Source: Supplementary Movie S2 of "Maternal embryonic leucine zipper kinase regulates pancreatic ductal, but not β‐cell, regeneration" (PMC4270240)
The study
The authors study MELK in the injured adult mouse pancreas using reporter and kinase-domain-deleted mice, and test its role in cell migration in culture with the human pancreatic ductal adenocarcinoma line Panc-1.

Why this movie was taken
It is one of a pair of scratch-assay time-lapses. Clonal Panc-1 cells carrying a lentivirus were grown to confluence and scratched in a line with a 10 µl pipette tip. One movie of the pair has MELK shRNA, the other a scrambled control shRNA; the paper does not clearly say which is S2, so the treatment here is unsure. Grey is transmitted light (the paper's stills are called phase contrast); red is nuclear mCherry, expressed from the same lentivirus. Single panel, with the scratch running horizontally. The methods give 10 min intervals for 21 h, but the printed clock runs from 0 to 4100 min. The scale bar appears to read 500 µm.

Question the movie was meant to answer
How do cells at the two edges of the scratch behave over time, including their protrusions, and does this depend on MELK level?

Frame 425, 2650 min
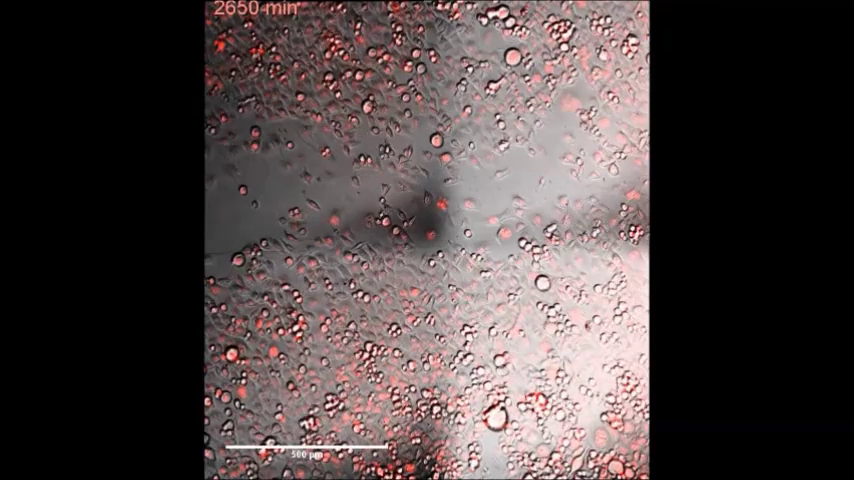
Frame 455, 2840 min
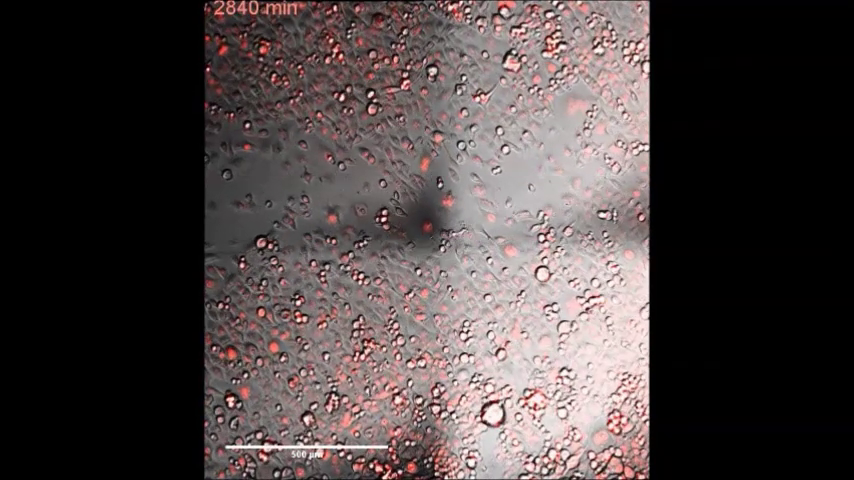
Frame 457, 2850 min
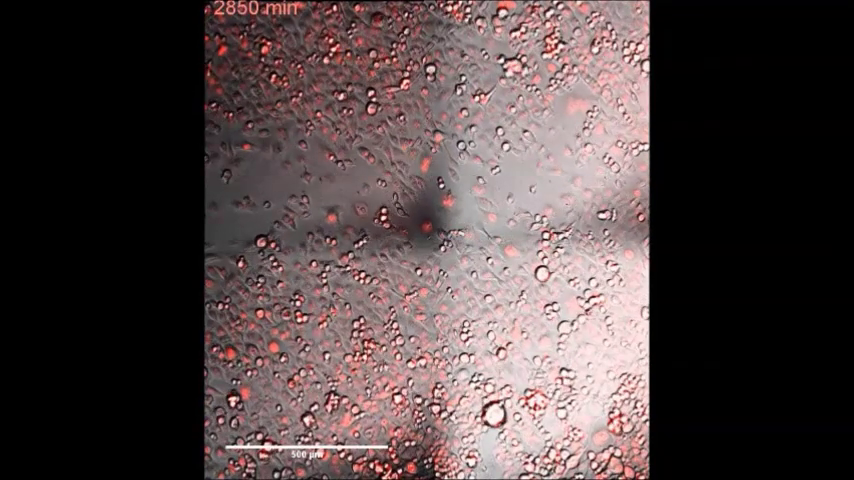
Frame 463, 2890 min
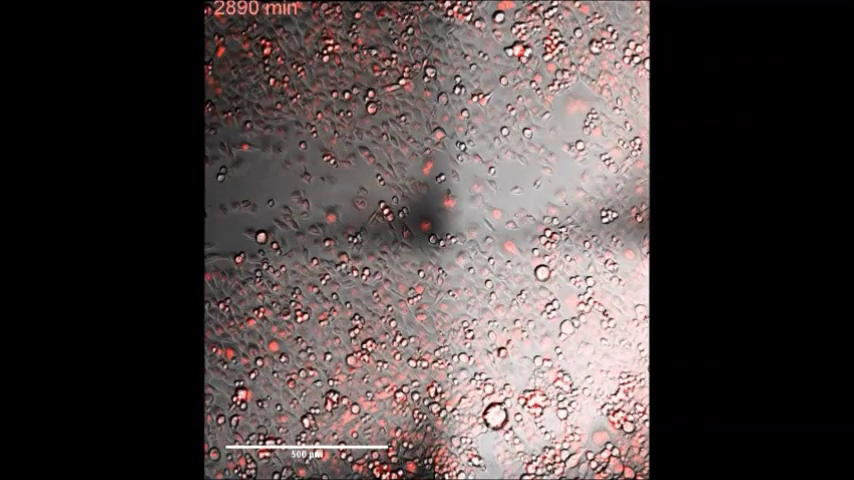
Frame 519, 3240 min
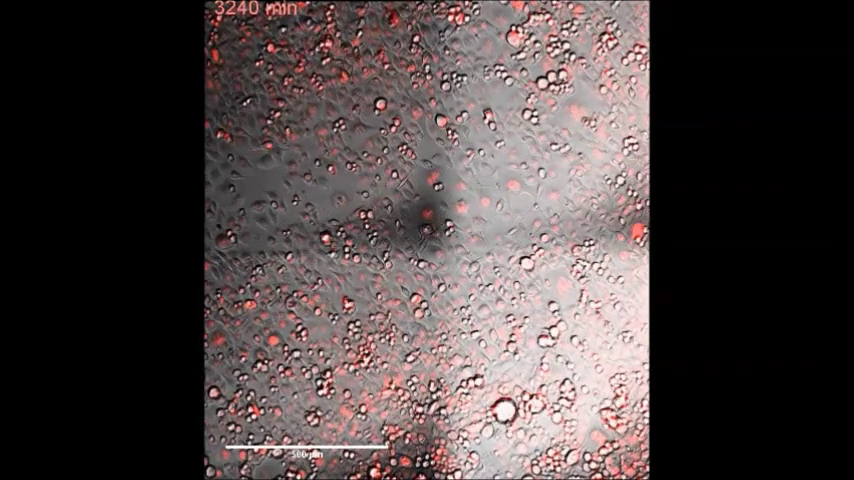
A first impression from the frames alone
Large cells repeatedly round up, become two-lobed, re-merge and flatten as one cell with two-part mCherry signal. Seen: three separate large cells show the same order of events (rounding, two lobes, single body again, flattening with paired mCherry patches). Established: a cleavage furrow that forms and regresses leaves a binucleate cell. Inference: late cytokinesis failure, rather than slippage without a furrow, may keep producing giant cells in this culture. Smaller cells in the same field give two separate daughters, so the defect may depend on cell size or ploidy. MELK has been linked to mitosis and the cell cortex, so the knockdown itself could cause it, but the treatment here is unsure and giant cells exist at time zero.

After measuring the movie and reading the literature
Giant cancer cells fail to finish dividing
In one scratch movie of a pancreatic cancer line, 10 of 13 large cells whose outcome could be judged rounded up, pinched into two or more lobes and became one giant cell again, 2 more probably did so and 1 divided; the paired movie with the other treatment shows the same thing, so it looks like the known fate of cells with too many chromosomes rather than a MELK effect.

Some Panc-1 cells in this scratch culture are far larger than their neighbours. Do they really start to divide and then give up?

Two limits come first. There is no membrane or chromosome marker, so furrow, ploidy and number of nuclei are untested. And the paired red signal that suggested binucleate cells is not general: of seven large cells that flattened, only one shows a clear new two-part patch, while four end with a single patch.

The shape change itself is real. The clearest cell, alone at the upper front, has one large compact nucleus for about 8 h, rounds for about 95 min, pinches into two lobes, becomes one body again and flattens. Its nucleus, nearly round before (aspect ratio 1.17), is then elongated and two-part (1.68) for about 21 h, still connected. In the mid-gap cell one red patch was already alongside before flattening, and the upper-sheet cell has three or four lobes and no clear end.

I then viewed 48 of 56 tracks of large rounded cells in this movie. Of 13 cells that lobed and could be judged, 10 re-merged, 2 probably did and 1 divided fully. The divider was as wide by the detector as the clearest failing cell, so size alone does not decide. Among 23 smaller tracks, about nine other cells gave two daughters and none clearly re-merged, one being ambiguous. Scoring was by eye and not blinded, and many tracks could not be classified.

The paired movie shows three clear cases and one possible. The pair has opposite treatments, so knockdown is not required. S1 is probably the control, because it closes faster as in Figure 6 (inference). Whether MELK changes the rate cannot be tested with one movie per arm. MELK-null lines have normal cytokinesis elsewhere.

Failed division of probably polyploid giant cells is the best explanation. Late furrow regression fits the first cell. Slippage or restitution fits others as well or better: rounding lasts up to about 25 h, lobes are often many, and the final nucleus is often single. Virus load and long imaging may contribute.

The source passages and Figure 6 report migration, lamellipodia and MELK mRNA, not these divisions. The nearest paper opened shows delayed, failed division of large polyploid cells after Aurora B inhibition; restitution endomitosis is known in ovarian giant cells. What is left as new is an unreported example in Panc-1 without an antimitotic drug. Interest is modest.

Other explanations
1. Mitotic slippage or restitution with blebbing, no real furrow. For: single final nucleus in E, F, H and I; hours-long rounding in D, E, I and one S1 cell; irregular lobes in C, F, I and K. Against: one clean plane in A, B and E. About 40% as the main route across the cells.
2. Complete division then daughter fusion. For: lobes look nearly separate for about an hour in E and one S1 cell. Against: lobes stay in contact. About 8%.
3. Two complete overlapping daughters, or a neighbour's nucleus. For: B and C are crowded, and one patch beside B was there before flattening. Against: A stays one connected patch for about 21 h. Below 5% for A, 20-25% for the paired signal in B or C.
4. MELK knockdown causes it. For: the source introduction links MELK to cytokinesis. Against: seen under both treatments; MELK-null lines show normal cytokinesis (PMC5365317). The test, a failure rate per arm with rescue, cannot be run: one movie per arm, unequal density, labels inferred. About 10% for a contribution.
5. Virus load (MOI about 50) or long imaging. For: up to 68 h of imaging on the printed clock. Against: small cells keep dividing and H fails as early as about 18 h. No uninfected movie exists. About 20% as a contributor.

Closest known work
Nearest, PMC11711630 (opened, passages): large polyploid C33A/CaSki cells after Aurora B inhibitor delay in mystified mitosis more than 3 times normal, with failed and asymmetric division; above 8n viable daughters become very unlikely. Same: delayed, failed, lobed division of very large cells. Differs: drug-induced, cervical lines. Left as new: unreported examples in clonal Panc-1 without an antimitotic drug, in both arms of this pair.
PMC9957731 (opened, passages): ovarian giant cancer cells use multipolar endomitosis and restitution multipolar endomitosis without cytokinesis; restitution fits the single-nucleus outcomes here. Differs: spindle and H2B markers, ovarian organoids.
PMC6721694 (opened, passages): slippage, cytokinesis failure and fusion in MGC-803 and MCF-7, mostly after heat.
PMC3208627 (opened, passages): tetraploid cells re-enter mitosis and p53 loss raises multipolar mitosis.
PMC5177773 (opened, passages): giant-cell cycle with endomitosis after paclitaxel.
PMC11269155 (opened, passages): review; cytokinesis failure as one origin, giant cells found in pancreatic cancer among others.
PMC5365317 (opened, passages): MELK-null lines have normal cytokinesis; OTS167 blocks it off-target.
PMC11090133 (opening of abstract only): late cytokinetic regression in human hepatocytes.

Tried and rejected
First detector run gave no output; redone in checks. First nuclear trace of A before rounding locked onto a neighbour; redone in a check. I first took cell I from the end of its track as flattening without lobing; the full strip shows lobes at 399-405. Automatic size-versus-outcome scoring was dropped because many tracks are lobes, clusters or neighbours. A strict size threshold is rejected: one large cell with A's detector radius divides. A per-arm rate was not calculated: one movie per arm, and S1 is much denser (8,864 circle detections against 1,894). Failed runs: the frame-number error in a check was fixed in a check, an unsupported option in a check was dropped, and a sampling error in a check was redone in a check. Repeated frames or a splice as the cause was rejected (strips).

